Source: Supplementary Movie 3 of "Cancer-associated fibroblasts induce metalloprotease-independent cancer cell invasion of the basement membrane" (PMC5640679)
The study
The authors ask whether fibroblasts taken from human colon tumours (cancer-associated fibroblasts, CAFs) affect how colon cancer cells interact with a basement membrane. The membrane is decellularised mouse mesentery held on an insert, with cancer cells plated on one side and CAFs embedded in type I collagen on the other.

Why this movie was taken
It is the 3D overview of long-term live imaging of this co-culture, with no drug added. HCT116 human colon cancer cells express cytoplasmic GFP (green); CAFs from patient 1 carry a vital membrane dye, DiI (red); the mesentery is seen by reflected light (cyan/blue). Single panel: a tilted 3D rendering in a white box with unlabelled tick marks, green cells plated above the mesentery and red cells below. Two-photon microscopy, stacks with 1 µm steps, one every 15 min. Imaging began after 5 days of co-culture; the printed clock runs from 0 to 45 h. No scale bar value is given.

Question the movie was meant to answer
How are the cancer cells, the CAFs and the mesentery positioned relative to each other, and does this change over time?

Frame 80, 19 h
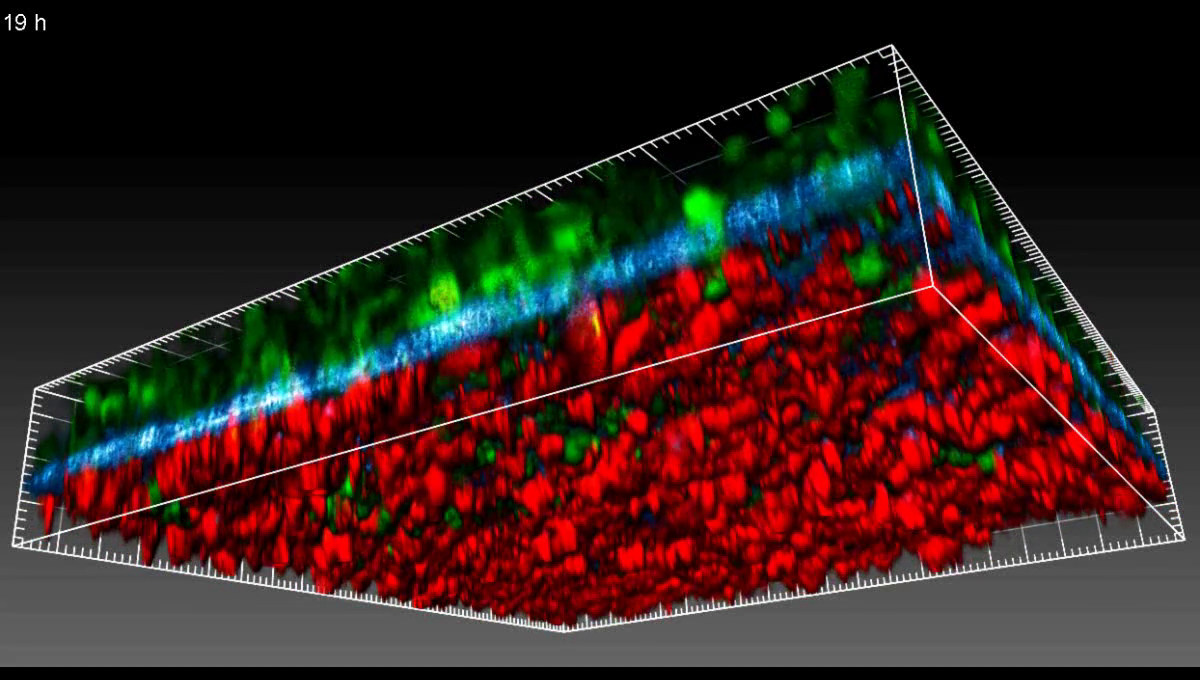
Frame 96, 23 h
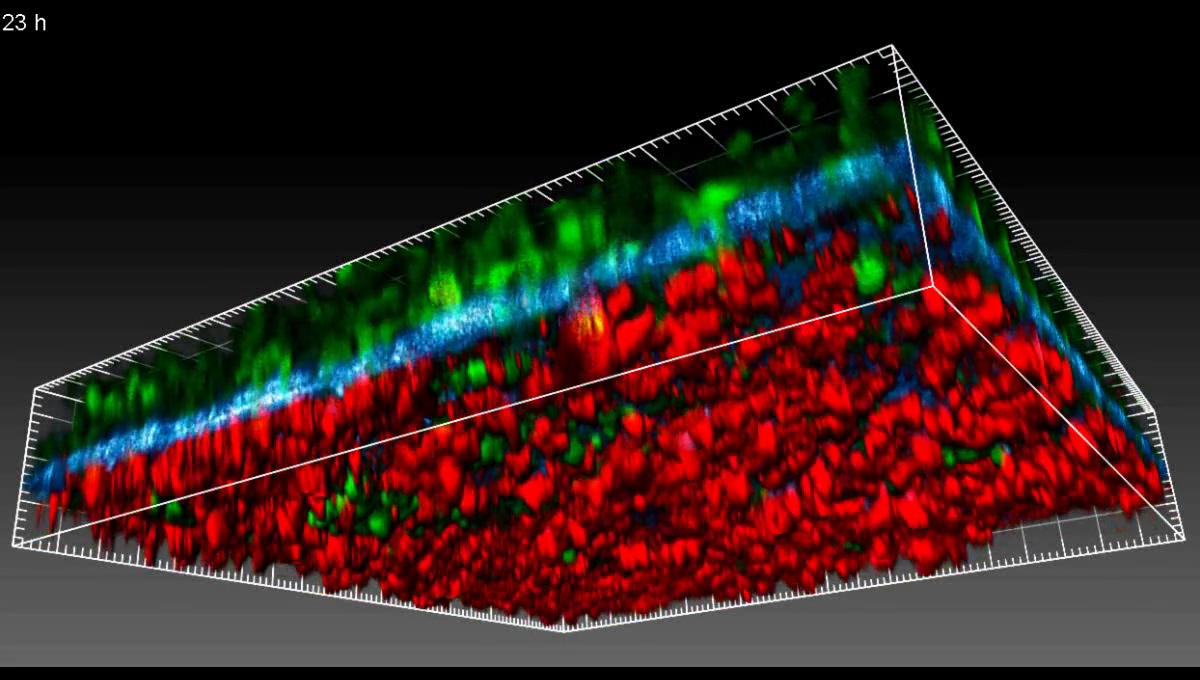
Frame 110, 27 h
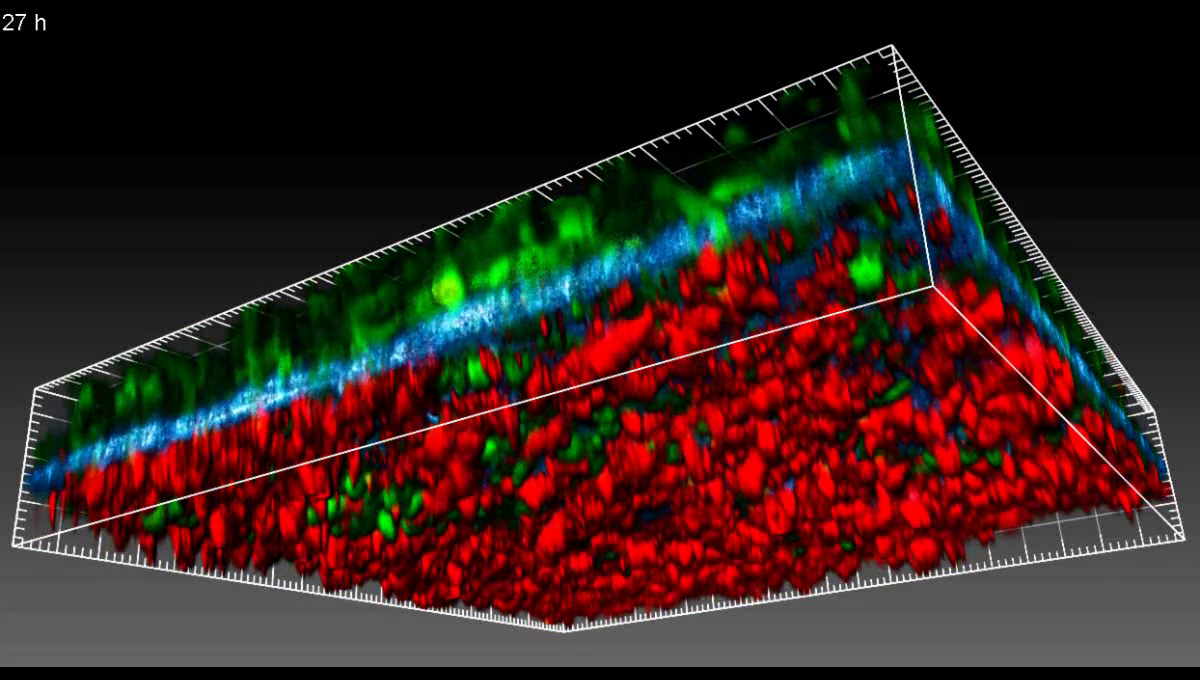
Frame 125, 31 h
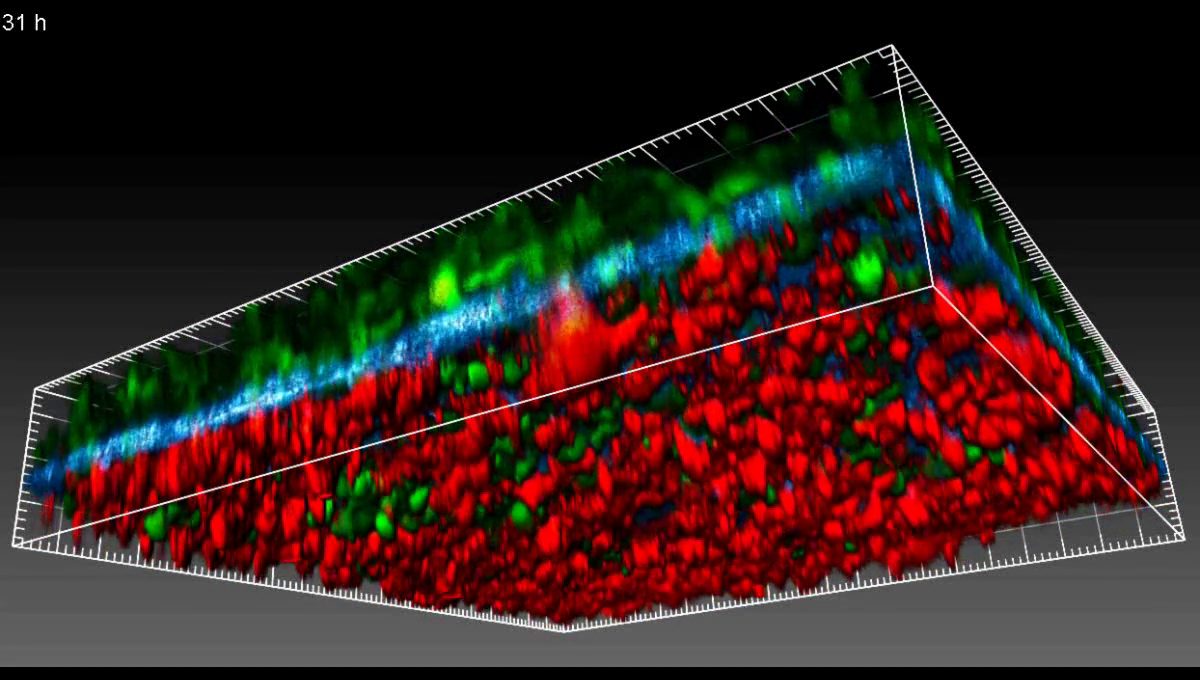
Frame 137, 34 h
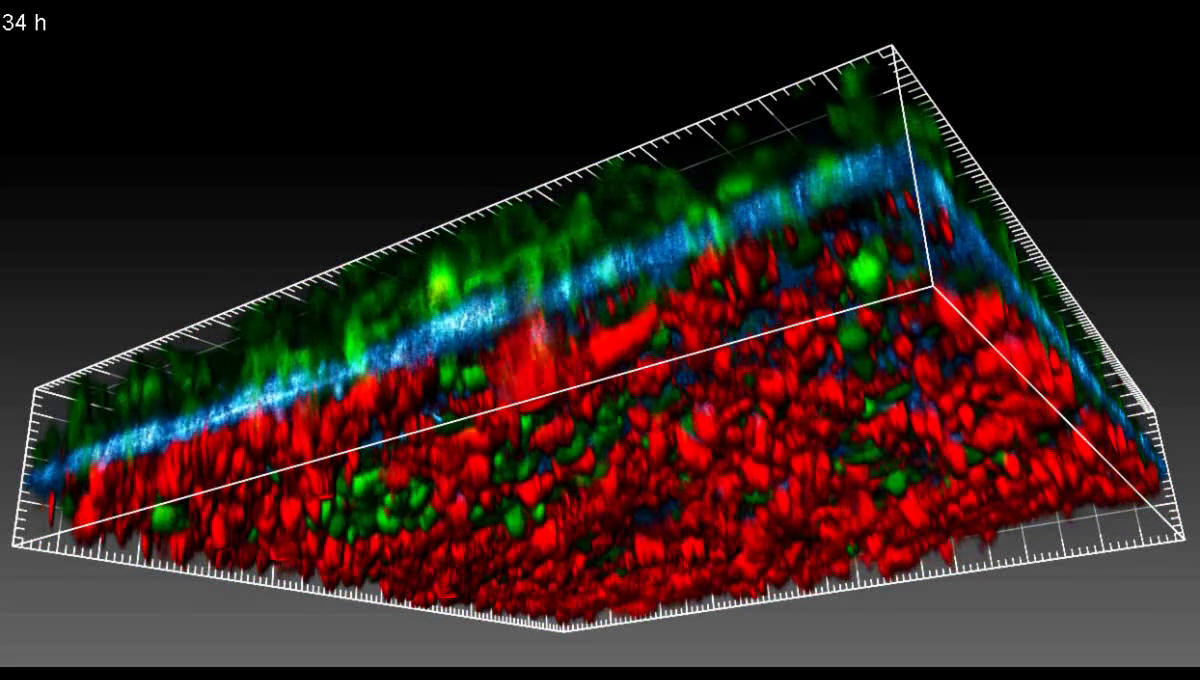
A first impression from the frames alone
A CAF-linked weak stretch of mesentery appears twice, travels with the CAF tip and then fills in. Frames: a tall CAF fills in against the sheet at about frames 73-80. The reflection above its tip weakens and reflective material appears inside the tip. Both are lost by about frame 105 when the cell lets go. A second episode starts near frame 120, and the weak stretch follows the CAF tip along the sheet to about frame 137 before most of the reflection returns by 158. Established: fibroblasts contract and displace matrix, and CAF pulling on basement membrane is plausible prior knowledge. Inference: the extra point here is reversibility and movement. The sheet may act as an elastic layer that CAFs load and unload over hours, opening short-lived permissive windows rather than permanent holes. Optical distortion by a tall cell at the cut face is the main rival.

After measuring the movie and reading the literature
Membrane dims above two fibroblasts, then brightens again
A membrane between cancer cells and fibroblasts twice lost about a third to nearly a half of its local reflection above a fibroblast, in one case following the moving cell, and regained most of it within hours; the paper already reports such short-lived gaps, and the movie cannot show whether the sheet was pulled and sprang back or was partly hidden by the cell.

Cause first: whether the fibroblast pulled the membrane open or hid it could not be tested. There is no sheet-height, bead, second-label or live drug data in these movies.

Cancer cells leave a carcinoma in situ by crossing a basement membrane. The paper argues that fibroblasts help by pulling on it. The first reader saw a weak stretch of membrane appear twice over a fibroblast, move with it and fill in.

Those two events are real in the pixels. The first takes the band to 0.68 of its own median at frames 78-94, back to 0.96 by frame 107 as the fibroblast leaves. The second runs along the sheet with one bright fibroblast, with minima of 0.56-0.67 between frames 122 and 138, and most signal returns. The same recording seen from above shows both. Dye bleed-through does not explain the reflective signal in the tip. Drift overlaps the first onset. Only 2 of the 14 largest dips in the band show both extra red and extra reflective material.

Counting events narrows the link. A dip of at least 15% accompanies 9 of 50 fibroblast events that carry reflective material (2 of 21 in Movie 3, 7 of 29 in Movie 7) and 0 of 32 that do not; chance placement gives about 3%. The two in Movie 3 are the reported ones. So reflective material seems needed but is mostly not enough, and neither simple shadow nor simple pulling predicts this by itself.

For displacement: in the first event the signal missing from the band is largely found below it, and one Movie 7 cell has a reflective streak leading from the sheet. For optical loss: light should cross the fibroblasts first (inferred), reflection falls weakly over bright fibroblasts across the field without lag, also in the early Movie 4. In the second event total signal falls, green falls as well, and fibres do not shift sideways. A reflecting fibroblast could make both the tip signal and the shadow.

The paper already reports transient gaps, nearby fibroblasts and pulling, and Fig. 5a shows gaps with such streaks. Early-stage Supplementary Fig. 8 does not settle the shadow question. What remains is the timing of two events and the travel of one. Elastic loading and permissive windows stay inference. Raw stacks with laminin label or beads, compared with equally reflective fixed fibroblasts, would decide it.

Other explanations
1. A reflective, scattering CAF (rounded, blebbing or overlapping) shadows the sheet. For: inverted microscope, CAFs in collagen on the lower side, 488 nm reflection, so light should cross CAFs first (geometry inferred); Movie 6 reflection falls with red change, to 0.87 at the strongest (r -0.23; nulls 0 to -0.03), 53 of 63 bright CAF events below 1 against 60% of displaced controls, 22 of 63 below the control 5th percentile, zero lag and at most 1 px offset; similar fall in Movie 4 at days 2-5 (r -0.16, 0.90 at the strongest); green also lower in 4 of the 5 clearest Movie 7 dips with a ratio of 0.82 or less after frame 30, about 0.7-0.8 in three, though some may be cell movement. Against: 0 of 32 red CAFs without reflective material dim the band and 41 of 50 reflective CAFs do not either; green not lower in episode 1 (1.1-1.7; a check: 1.18) or at Movie 7 x 191-211 (1.14). Main cause 0.45.
2. DiI bleed-through: against, a check. 0.05.
3. Drift or change of cut face: overlaps episode 1 onset, but the dip moves with one CAF and is also in Movie 6 rows 6-12. Main cause 0.12.
4. Proteolysis then re-deposition: return within hours with similar texture makes it unlikely (inference). 0.03.

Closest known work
PMC5640679 (opened) is the nearest: same recording series, already reports transient gaps and CAF pulling. Left as new: only the time course and travel of reflection loss, n = 2 events.
PMC9498339 (passages opened): cancer spheroids perforate BM, holes expand, mainly proteolysis; no CAFs, no reversal in the passages read.
PMC8070162, PMC8394122 (search openings only): force-driven BM disruption by breast acini; no CAFs.
PMC9915997 (opening only): stromal cells put tension on BM and wrinkle it; no gaps mentioned.
PMC6175826 (opening only): plastic, irreversible matrix deformation; contrasts with recovery.

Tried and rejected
Any bright CAF dims the band: rejected in y/z (0 of 32 without reflective material), but a weak general form exists in x/y. Any CAF with reflective material dims the band: rejected too, 41 of 50 do not. My earlier pixel averages (band 0.73 and 0.66 with reflective material, 1.00 without) are not independent samples and are dominated by few events; the event counts replace them. Fibre shift: none found, while the same search finds the field-wide 0.5-1.5 px shift. Trailing of the dip behind the CAF in episode 2 (11-16 px): not used, the strip is oblique to the rendered z-axis. Total-blue and red maps in a check had an indexing fault, replaced in a check. Several Movie 7 events touch the start or end of the movie, so their recovery was not counted.

